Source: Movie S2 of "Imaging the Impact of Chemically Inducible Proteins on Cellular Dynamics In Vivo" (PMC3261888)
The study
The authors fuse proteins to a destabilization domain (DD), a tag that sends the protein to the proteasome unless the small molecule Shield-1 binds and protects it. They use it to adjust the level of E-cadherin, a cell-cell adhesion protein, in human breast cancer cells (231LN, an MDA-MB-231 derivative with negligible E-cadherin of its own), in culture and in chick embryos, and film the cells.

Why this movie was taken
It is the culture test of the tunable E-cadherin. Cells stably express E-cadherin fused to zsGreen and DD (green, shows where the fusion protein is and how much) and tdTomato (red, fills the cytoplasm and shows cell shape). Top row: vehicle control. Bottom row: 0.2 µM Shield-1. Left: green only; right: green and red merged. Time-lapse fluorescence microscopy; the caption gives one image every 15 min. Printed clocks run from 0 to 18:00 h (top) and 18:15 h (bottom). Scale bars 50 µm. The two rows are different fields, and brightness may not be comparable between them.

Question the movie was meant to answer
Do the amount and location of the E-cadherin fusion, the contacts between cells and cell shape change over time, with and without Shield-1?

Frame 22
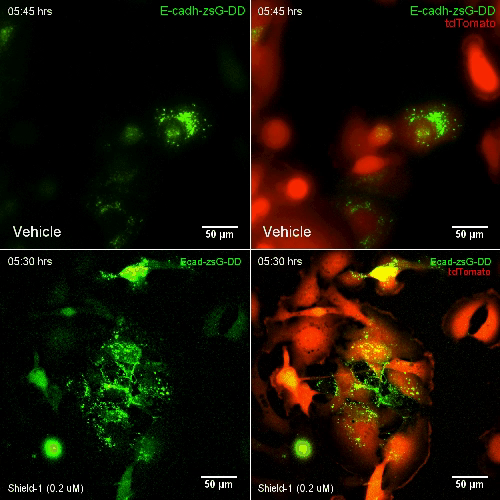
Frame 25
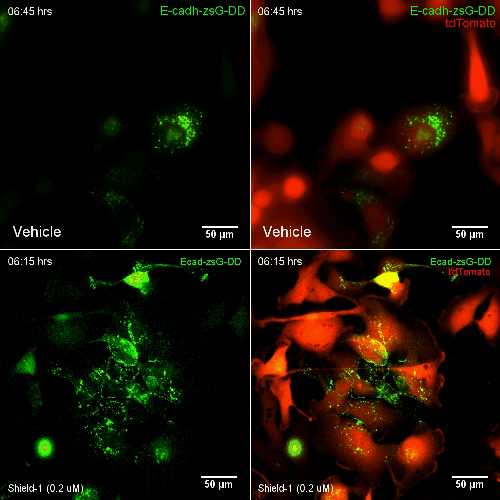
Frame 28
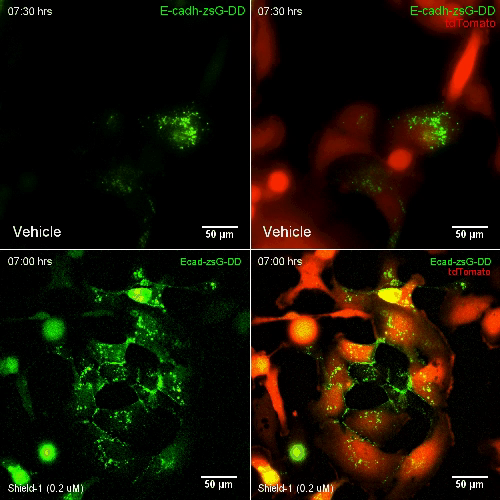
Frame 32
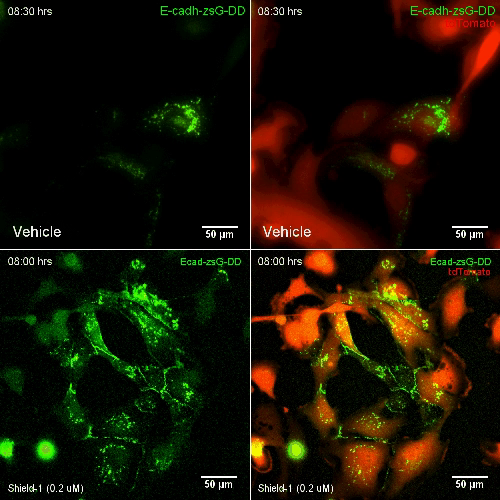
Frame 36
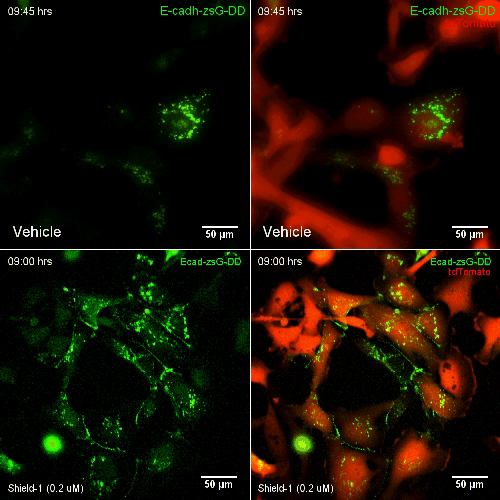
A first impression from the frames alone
A rounded fusion-poor cell comes to lie inside the fusion arc of the brightest vehicle cell: possible cell-in-cell event. Seen: a spindle-like tdTomato-bright cell shortens around 05:45, becomes a small compact body, and stays compact for many hours. It lies just below the fusion-bearing cell around 09:45-12:45, overlaps it by about 13:15-13:30, and from about 14:15 to 18:00 sits in the hollow of the puncta arc, moving with it. The notes read this hollow as a probable nucleus, but late in the movie it holds this bright round body. Established: E-cadherin expression can promote entosis, including in E-cadherin-poor breast cancer lines. Inference: the round cell may be engulfed or deeply indented into its host, pushing the host's organelles into a crescent. Overlap without engulfment is equally possible in a projected widefield image. If real, it would be a contact outcome in the no-Shield-1 control that a search for border lines would miss.

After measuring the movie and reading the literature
Round cell touches and slides past its neighbour
A small round cancer cell that seems to lie inside the green crescent of its neighbour is seen beside the neighbour's nucleus and then shifting along it, so this one film gives no support for one cell swallowing the other, although it cannot rule out a deep dent.

The deciding tests for engulfment (z-stack, membrane, nuclear and vacuole markers) cannot be run on this file. What follows concerns one pair of cells in one movie.

In the vehicle field a tdTomato-bright cell with almost no fusion protein shortens from a spindle to a compact sphere at about 05:45-07:00. It comes up to the brightest E-cadherin-zsGreen cell and touches it at about 13:00-13:30. That much of the first reader's account is right.

The sphere does not fill the hollow of the crescent. With the dim signal raised, a separate faint oval, most simply the host nucleus, is there in 16 of 16 late frames, and the sphere lies beside it. The crescent also needs no partner: it is present in 6 of 6 frames checked before contact, and the lower fusion cell has one with no sphere inside.

The sphere travels with the crescent only in part. From 15:00 to 16:30 it keeps a steady offset, which favours attachment or indentation. Over the whole contact it turns 58° round the oval (46-70° allowing for placement error), 41° of it in the last seven frames, and ends further away. Green puncta cover 39-82% of directions round the oval. Round the sphere they cover 3-12% up to 15:30, then more: counting the host alone, 12-25%, and 35% in the last frame. That late rise, some flattening and a few puncta on the sphere's lower edge count against simple overlap. No closed ring is seen.

Movie S1 offers a comparison without E-cadherin fusion. One bright round cell sits on a spread vehicle cell for about 6.5 h, and one sits over a Shield-1 colony and later appears as a pair. So this picture occurs without the fusion, though two cases give no rate and their height is unresolved too. Imaging was low-power fluorescence.

I favour contact with overlap or shallow indentation (83%), and give uptake by either neighbour 15%. The cause of rounding and the height of the sphere are untested.

Figure 5A prints these same cells at 12 and 18 h, unannotated; the text read or searched mentions no engulfment. Nearest known is cell-in-cell formation in MDA-MB-231 after E-cadherin re-expression (PMC4648412), so even a real event would be a known kind.

One side observation: a small red fragment becomes fully covered by fusion puncta between 16:00 and 18:00. Uptake and overlap both fit.

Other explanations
1. Complete or partial entosis/cannibalism by the bright cell, about 10%. For: long contact, co-movement in frames 55-61, flattening, rising late coverage (0.35 at frame 66); E-cadherin re-expression suffices for cell-in-cell formation in MDA-MB-231 (PMC4648412). Against: no ring or vacuole seen, body shifts 58° round the nucleus-like oval, vehicle condition with little stabilised fusion.
2. Uptake by, or wedging against, the lower fusion cell, about 5%. For: body ends between the two cells, lower-cell puncta along its edge. Against: no ring.
3. The round body is the host's own nucleus or lobe, about 1%. Against: tracked as a separate spindle-derived cell since frame 19.
4. Display or splice artefact, about 1%. Against: smooth track, no repeated frames.

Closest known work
Nearest, PMC4648412 (opened, passages): loss of E-/P-cadherin blocks homotypic cell-in-cell formation in MDA-MB-231 and re-expression induces entotic structures (citing the group's earlier work). Same: parental line and E-cadherin. Different: true cell-in-cell structures are counted there; here none is demonstrated, and the fusion is destabilised.
PMC5505699 (opened, passages): Cdc42 loss or mitotic rounding drives entosis in adherent culture. Same: rounded cell on an adherent neighbour. Different: cell-in-cell structures identified by confocal imaging.
PMC9632905 and PMC10453162 (search abstracts only): engulfment by senescent tumour cells; phagocytosis rising with E-cadherin in melanoma cells.
Left as new: nothing established.

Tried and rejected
60%-of-peak segmentation merges with the host's nuclear glow in frames 54-60; the 80% core was used. First coverage count used unequal radii for oval and body; repeated with equal radii, host-only masking and ±4 px jitter: the contrast holds, but host-only coverage of the body still rises late, so the earlier suggestion that the rise came only from the lower cell is withdrawn. My earlier statement that the body does not move with the arc is narrowed: it does in frames 55-61. Automated scale-bar measurement failed. Debris tracker jumped at frame 66, corrected by hand. First load of frames failed.

